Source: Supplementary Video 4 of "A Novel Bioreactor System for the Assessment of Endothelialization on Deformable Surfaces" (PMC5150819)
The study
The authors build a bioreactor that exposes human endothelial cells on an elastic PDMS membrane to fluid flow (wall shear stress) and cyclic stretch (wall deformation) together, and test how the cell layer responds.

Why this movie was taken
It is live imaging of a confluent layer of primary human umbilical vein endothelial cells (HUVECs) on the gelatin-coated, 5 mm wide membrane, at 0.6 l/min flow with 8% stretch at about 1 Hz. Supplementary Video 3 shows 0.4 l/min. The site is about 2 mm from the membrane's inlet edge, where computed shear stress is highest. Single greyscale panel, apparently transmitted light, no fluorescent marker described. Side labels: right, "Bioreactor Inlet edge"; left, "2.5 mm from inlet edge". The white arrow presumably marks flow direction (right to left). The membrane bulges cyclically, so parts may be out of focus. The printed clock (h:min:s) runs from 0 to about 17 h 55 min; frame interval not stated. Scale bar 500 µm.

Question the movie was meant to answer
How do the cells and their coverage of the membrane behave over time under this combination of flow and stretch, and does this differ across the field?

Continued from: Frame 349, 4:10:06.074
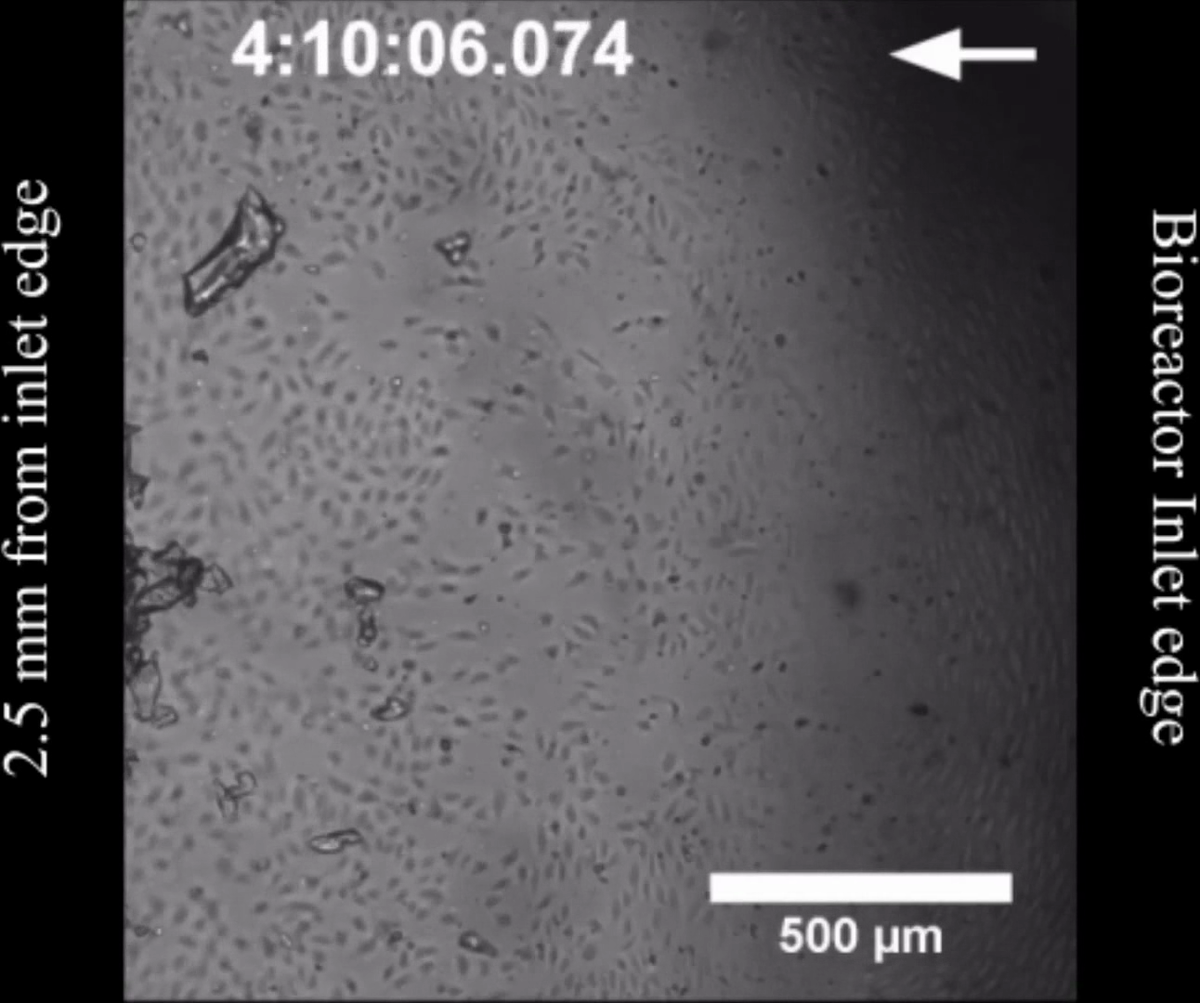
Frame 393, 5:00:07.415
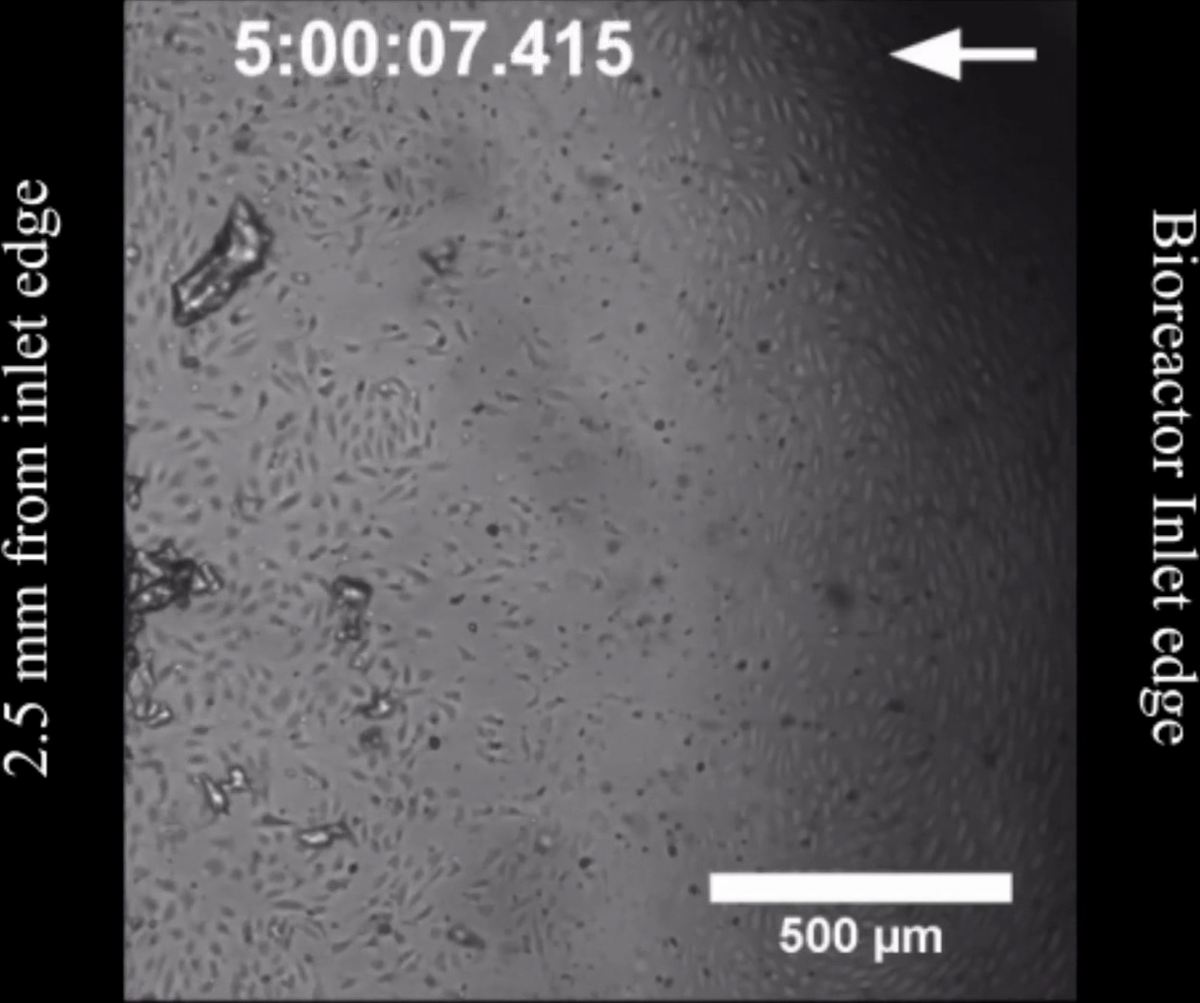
The mid-field island of HUVECs is now contracting, and its cover shrinks as its cells draw together. Its inlet-side margin first became straight and sharply outlined, then by five hours rounded inward around a smaller group of narrow, tightly packed cells. The shape barely changes as the membrane moves but differs between time points, so this is slow remodelling, although sharper focus exaggerates the crisp rim. Cells along the rim lie parallel to it, as expected if actomyosin tension runs along a free edge. The margin may also be thickening or starting to lift, but height cannot be read here. My earlier view that the island neither collapses nor spreads no longer holds.

Around it, cells are sparser, slender and variously oriented, so cells downstream of the island have probably separated from it or been lost. Toward the inlet, HUVECs remain dense and steeply across the flow. Cohesion is therefore failing regionally, which fits local mechanics better than general cell sickness, though neither is proven.

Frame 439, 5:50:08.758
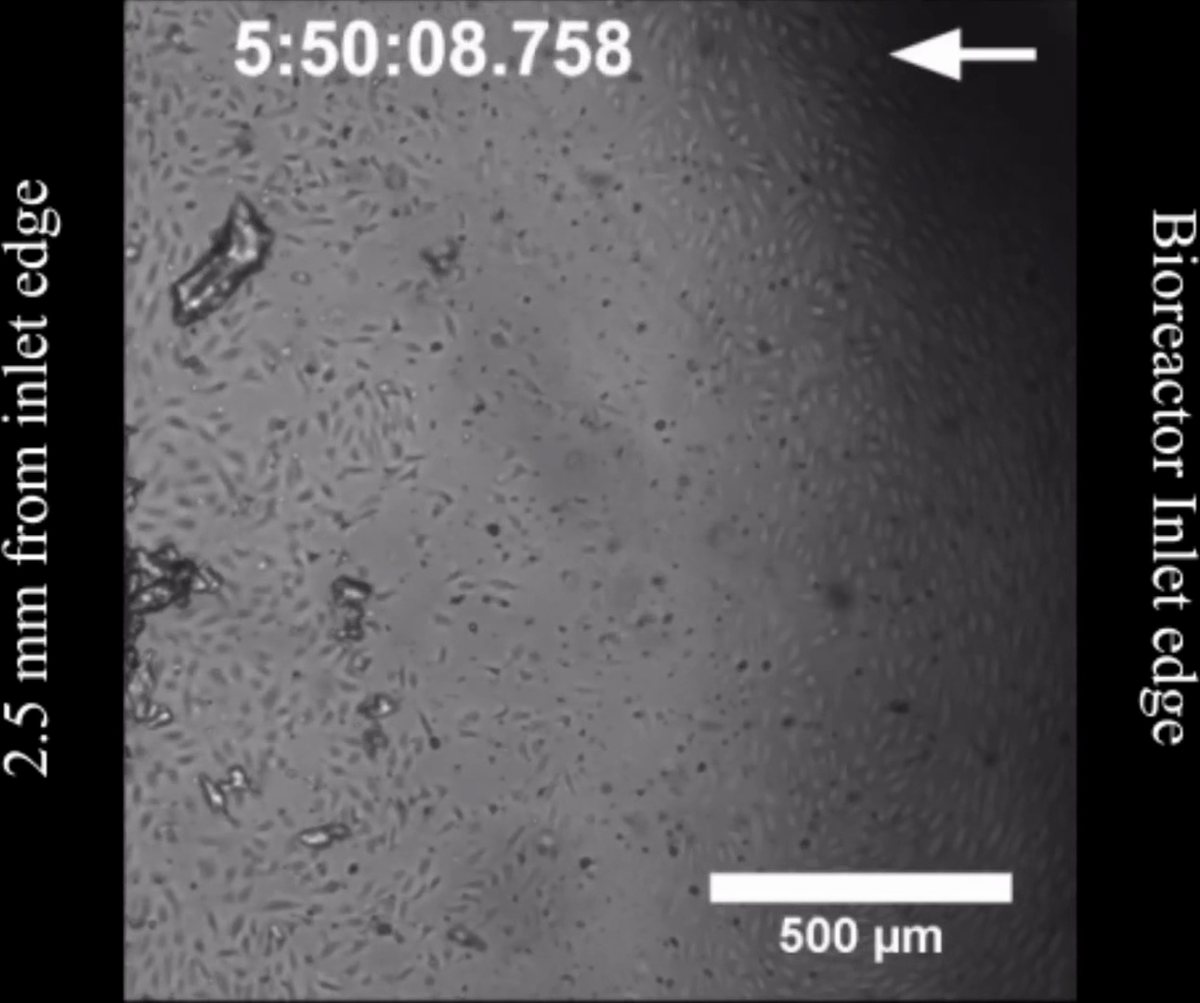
The island's tight rim is loosening without its cells collapsing into a ball, so its contraction has probably slowed or partly relaxed. By 5 h 25 min the rim looks weaker, and it remains broken at 5 h 50 min even when the cells within are sharp again, so focus alone is unlikely to explain it. The narrow cells inside still stand side by side, steeply across the flow, with their inlet-side limit in nearly the same place. Probably some rim cells have let go of their neighbours or spread flatter, easing the edge tension. The small bright bodies at the island's upper edge have been there since the start, so they are stuck particles, not shed cells. Just beyond that edge, a few dark, compact, haloed cells may be rounding up, but detachment is not caught.

Around the island, separated HUVECs remain slender, several lying along the flow just beyond it, yet the clearings do not reseal. Spreading and crawling are evidently not restoring cohesion. The dense layer nearer the inlet persists.

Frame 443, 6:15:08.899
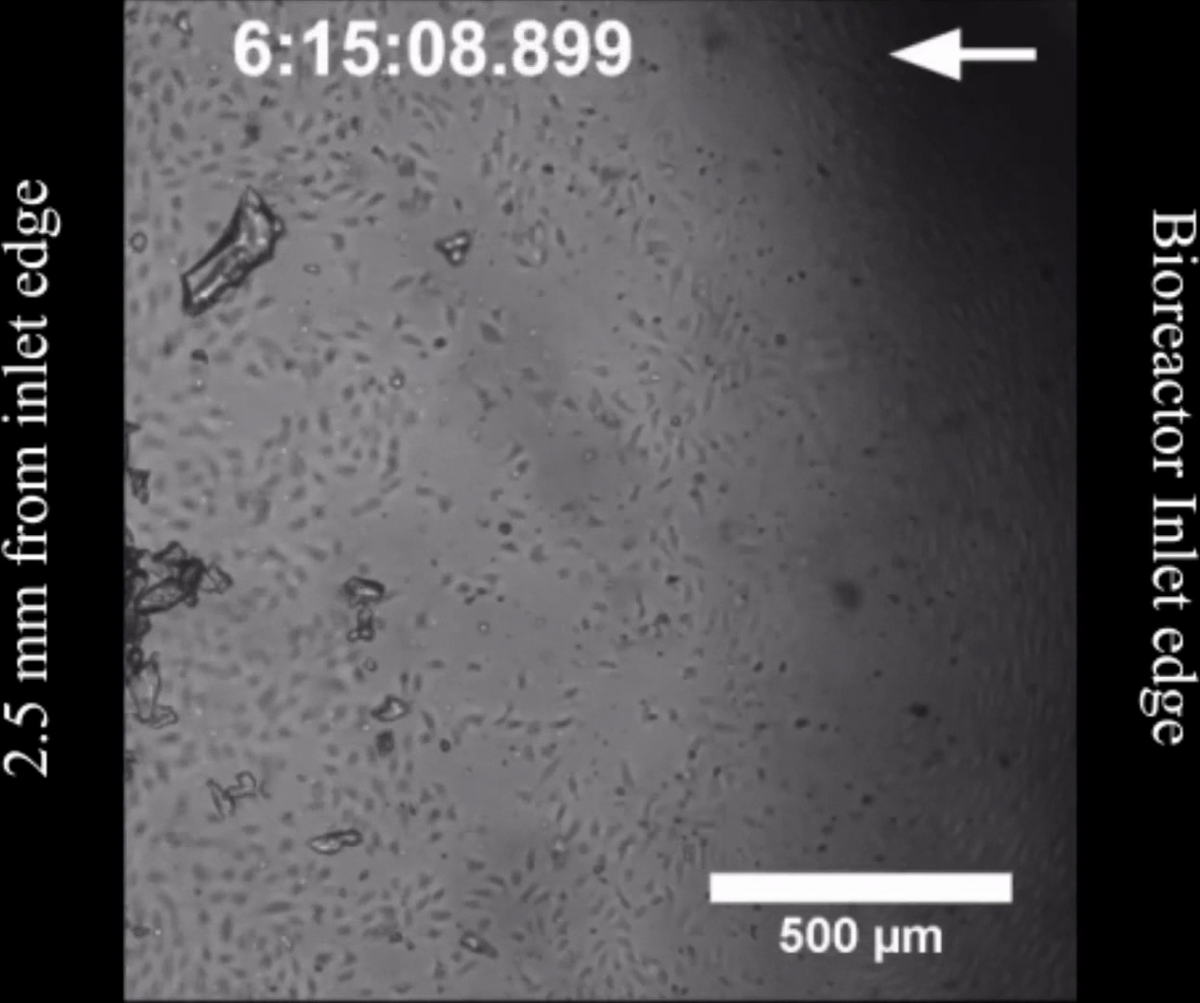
The island is losing its cohesion further: the compact side-by-side file of narrow HUVECs at its inlet side has thinned to a looser group with wider spaces between cells. Downstream focus is softer now, which can make cells look short and round, so I would not read rounding here, but blur alone should not space them out. Junctions between these cells have probably continued to let go, with some cells spreading, crawling off or detaching; none is caught leaving. The separated cells just beyond the island remain few, and the clearings are no more closed than before.

Toward the inlet, a band of HUVECs again shows dark on the far side of the clearing, where 25 minutes ago it looked faint. Focus reveals cells already there rather than regrowth. Compared with 4 h 10 min in similar focus, though, these cells are fewer, more slender and farther apart, so loss is spreading into this band while the sheet nearest the inlet stays dense. Island and debris moved together toward the inlet by about 20 µm, which fits passive membrane motion rather than migration.

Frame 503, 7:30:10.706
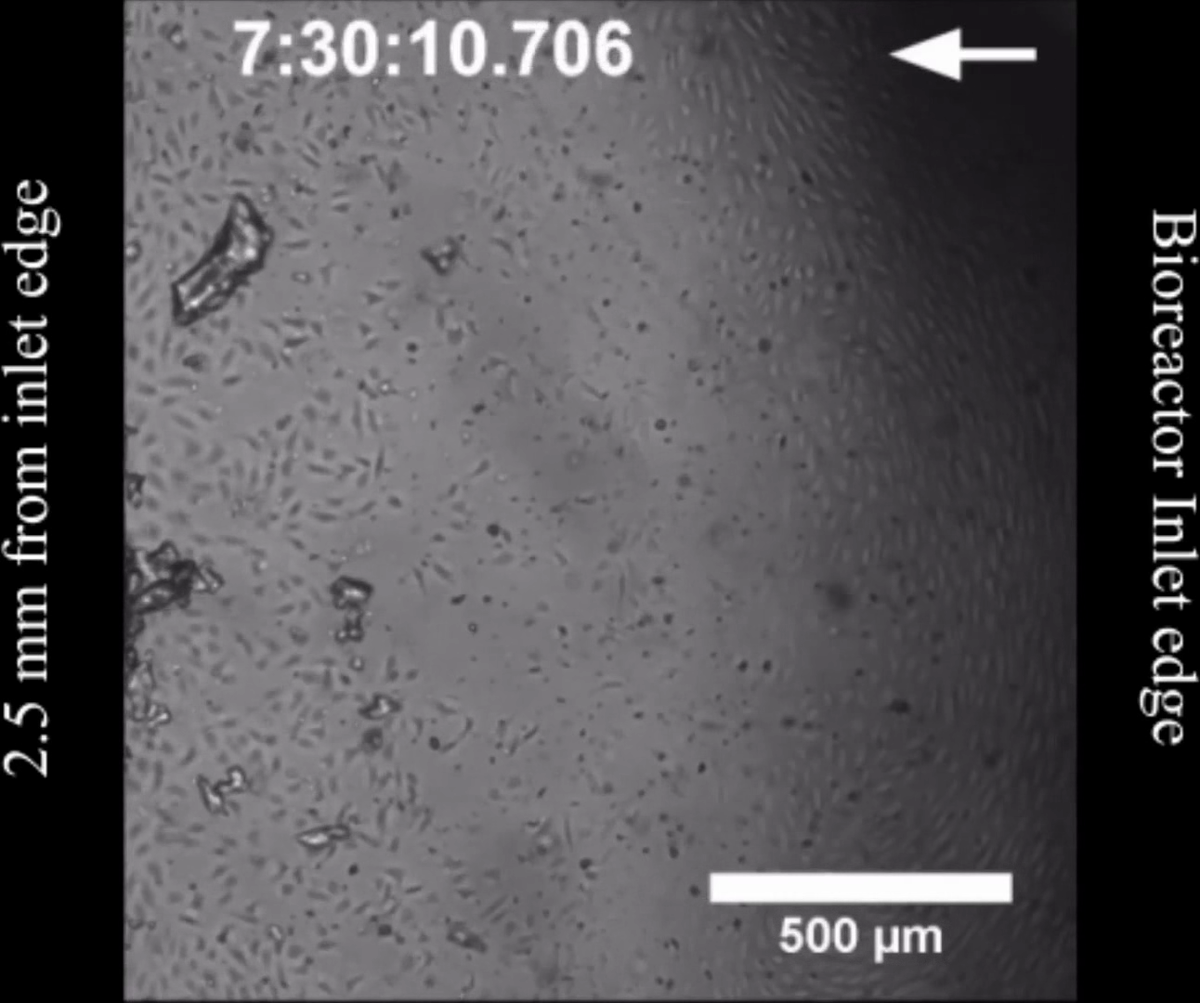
The island is breaking up into individual HUVECs, so cohesion keeps failing there while many cells stay attached. Its packed inlet-side group had loosened by 6 h 40 min. By 7 h 30 min, slender, often pointed cells lie apart where they once stood side by side, some steeply across the flow and others along it. The change builds over 75 minutes and persists across membrane positions, so focus alone cannot explain it. Tens of micrometres of rearrangement fits crawling by cells whose VE-cadherin contacts have probably loosened, although some may have detached unseen. With mixed orientations, these look like separated, spreading cells rather than an aligned endothelium, and the clearings still do not reseal.

Between the clearing and the inlet, the band of dark ovals is thinning too. At 7 h 05 min, in a focus that had shown the band well, fewer cells stand among the small dark bodies; by 7 h 30 min softer focus hides more of them. Nearest the inlet, slender HUVECs remain dense and steeply across the flow, so the layer persists there.

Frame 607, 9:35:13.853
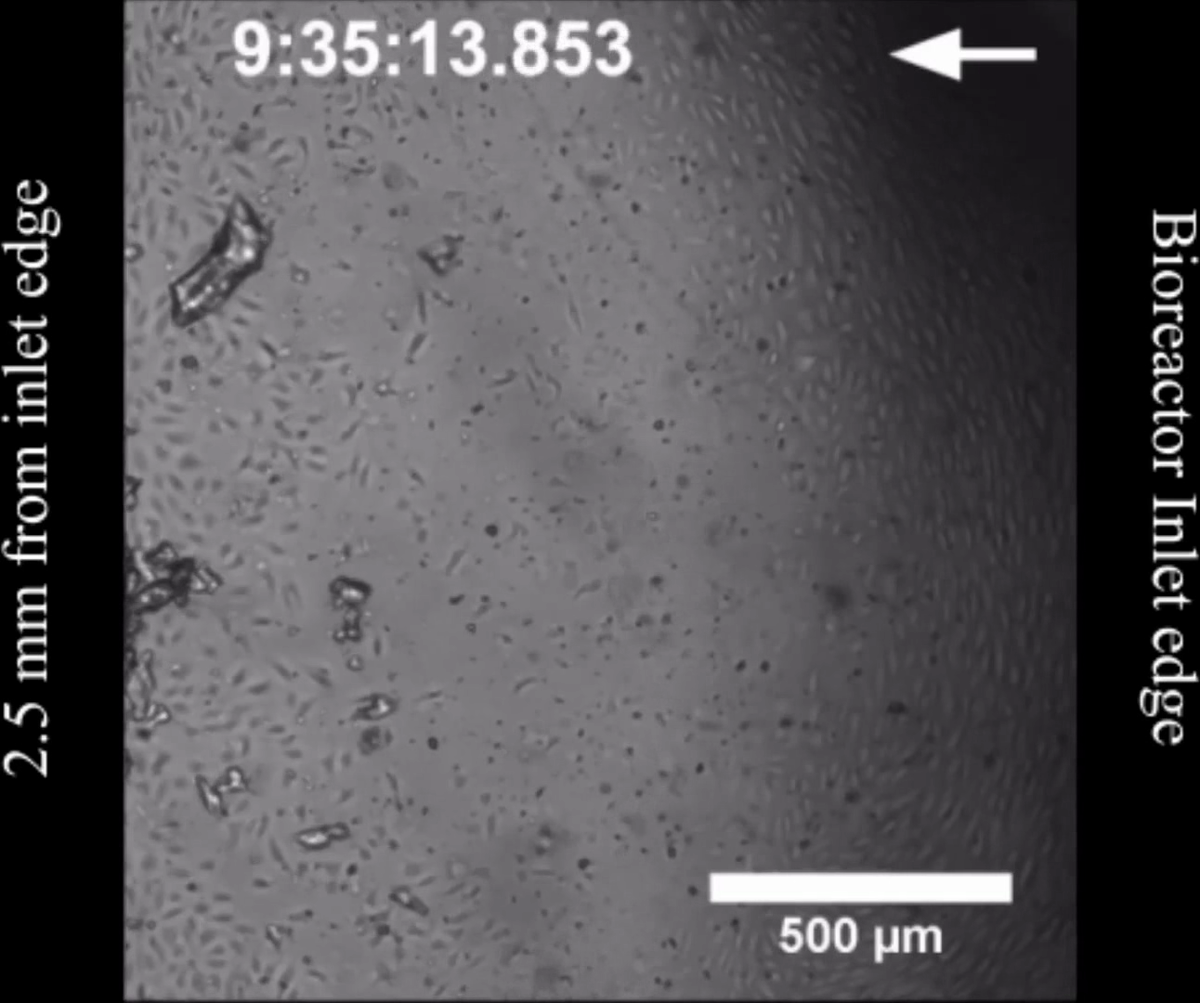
The HUVEC island is dissolving as a distinct group, and the open ground is widening rather than healing. Its inlet-side cells thinned gradually from about 8 h 20 min, leaving only a few small clusters, some still steeply across the flow. The boundary between island and downstream cells has blurred, so some cells may have crawled that way while others detached unseen; none is caught leaving.

Cells isolated in the clearing can still remodel. Below the small triangular body, a compact, haloed cell at 7 h 55 min elongated into a distinct spindle over about 100 minutes while shifting some 35 µm downstream, and it now lies steeply across the flow. Without neighbours, such cells probably spread and polarise through their own adhesions and stress fibres, but they are too few to restore a layer.

On the inlet side of the clearing, only sparse, mostly slender cells return when the membrane shifts at 9 h 10 min, so the loss there is real. Several small dark bodies remain in place for two hours, suggesting stuck remnants or debris. Nearest the inlet, the dense layer persists, but in its lower half the fringe bordering the clearing has thinned by about a quarter since 7 h 30 min.

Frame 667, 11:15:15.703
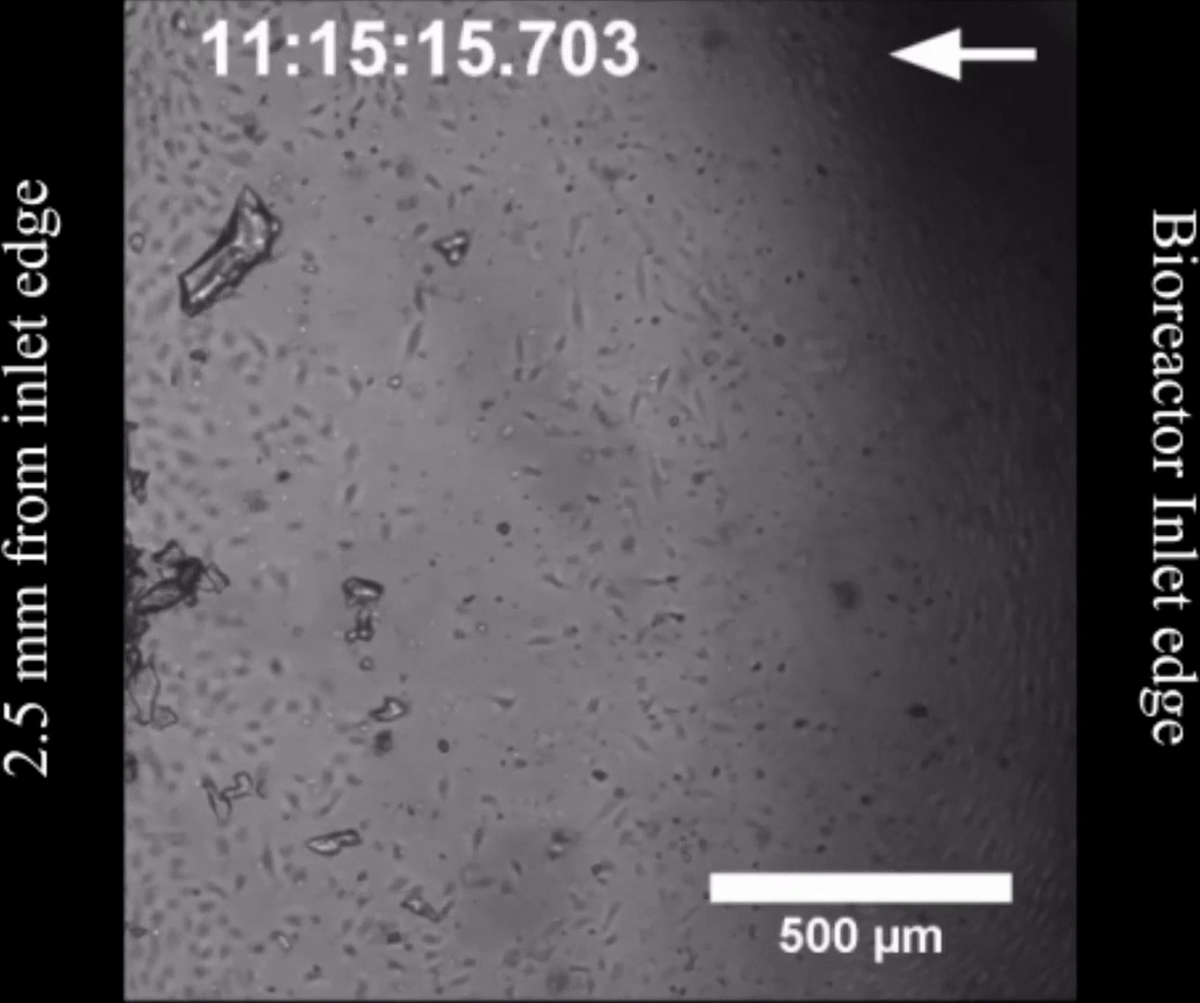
The HUVECs are still losing continuous cover around the former island, while a scattered population persists on the inlet side of the clearing. Below the largest body, the small clusters thinned stepwise from about 10 h, leaving a few isolated cells and wider open ground. Downstream blur now exaggerates the sparseness, but loss between similarly focused views supports continued separation, with crawling and unseen detachment both possible.

On the inlet side, slender HUVECs became easier to see from about 10 h 25 min, many steeply across the flow. Because downstream cells blurred at the same time, changing focus probably revealed many of them, although some may have crawled in or elongated. They are sparse and separated, far from the close cover of the first hour. Their orientation would fit strain avoidance if the main stretch runs along the flow.

The spindle-shaped cell below the triangular body keeps its steep orientation but creeps downstream by roughly 15 µm in 100 minutes. Its adhesions bear the load without close neighbours while probably turning over. The clearing remains unsealed.

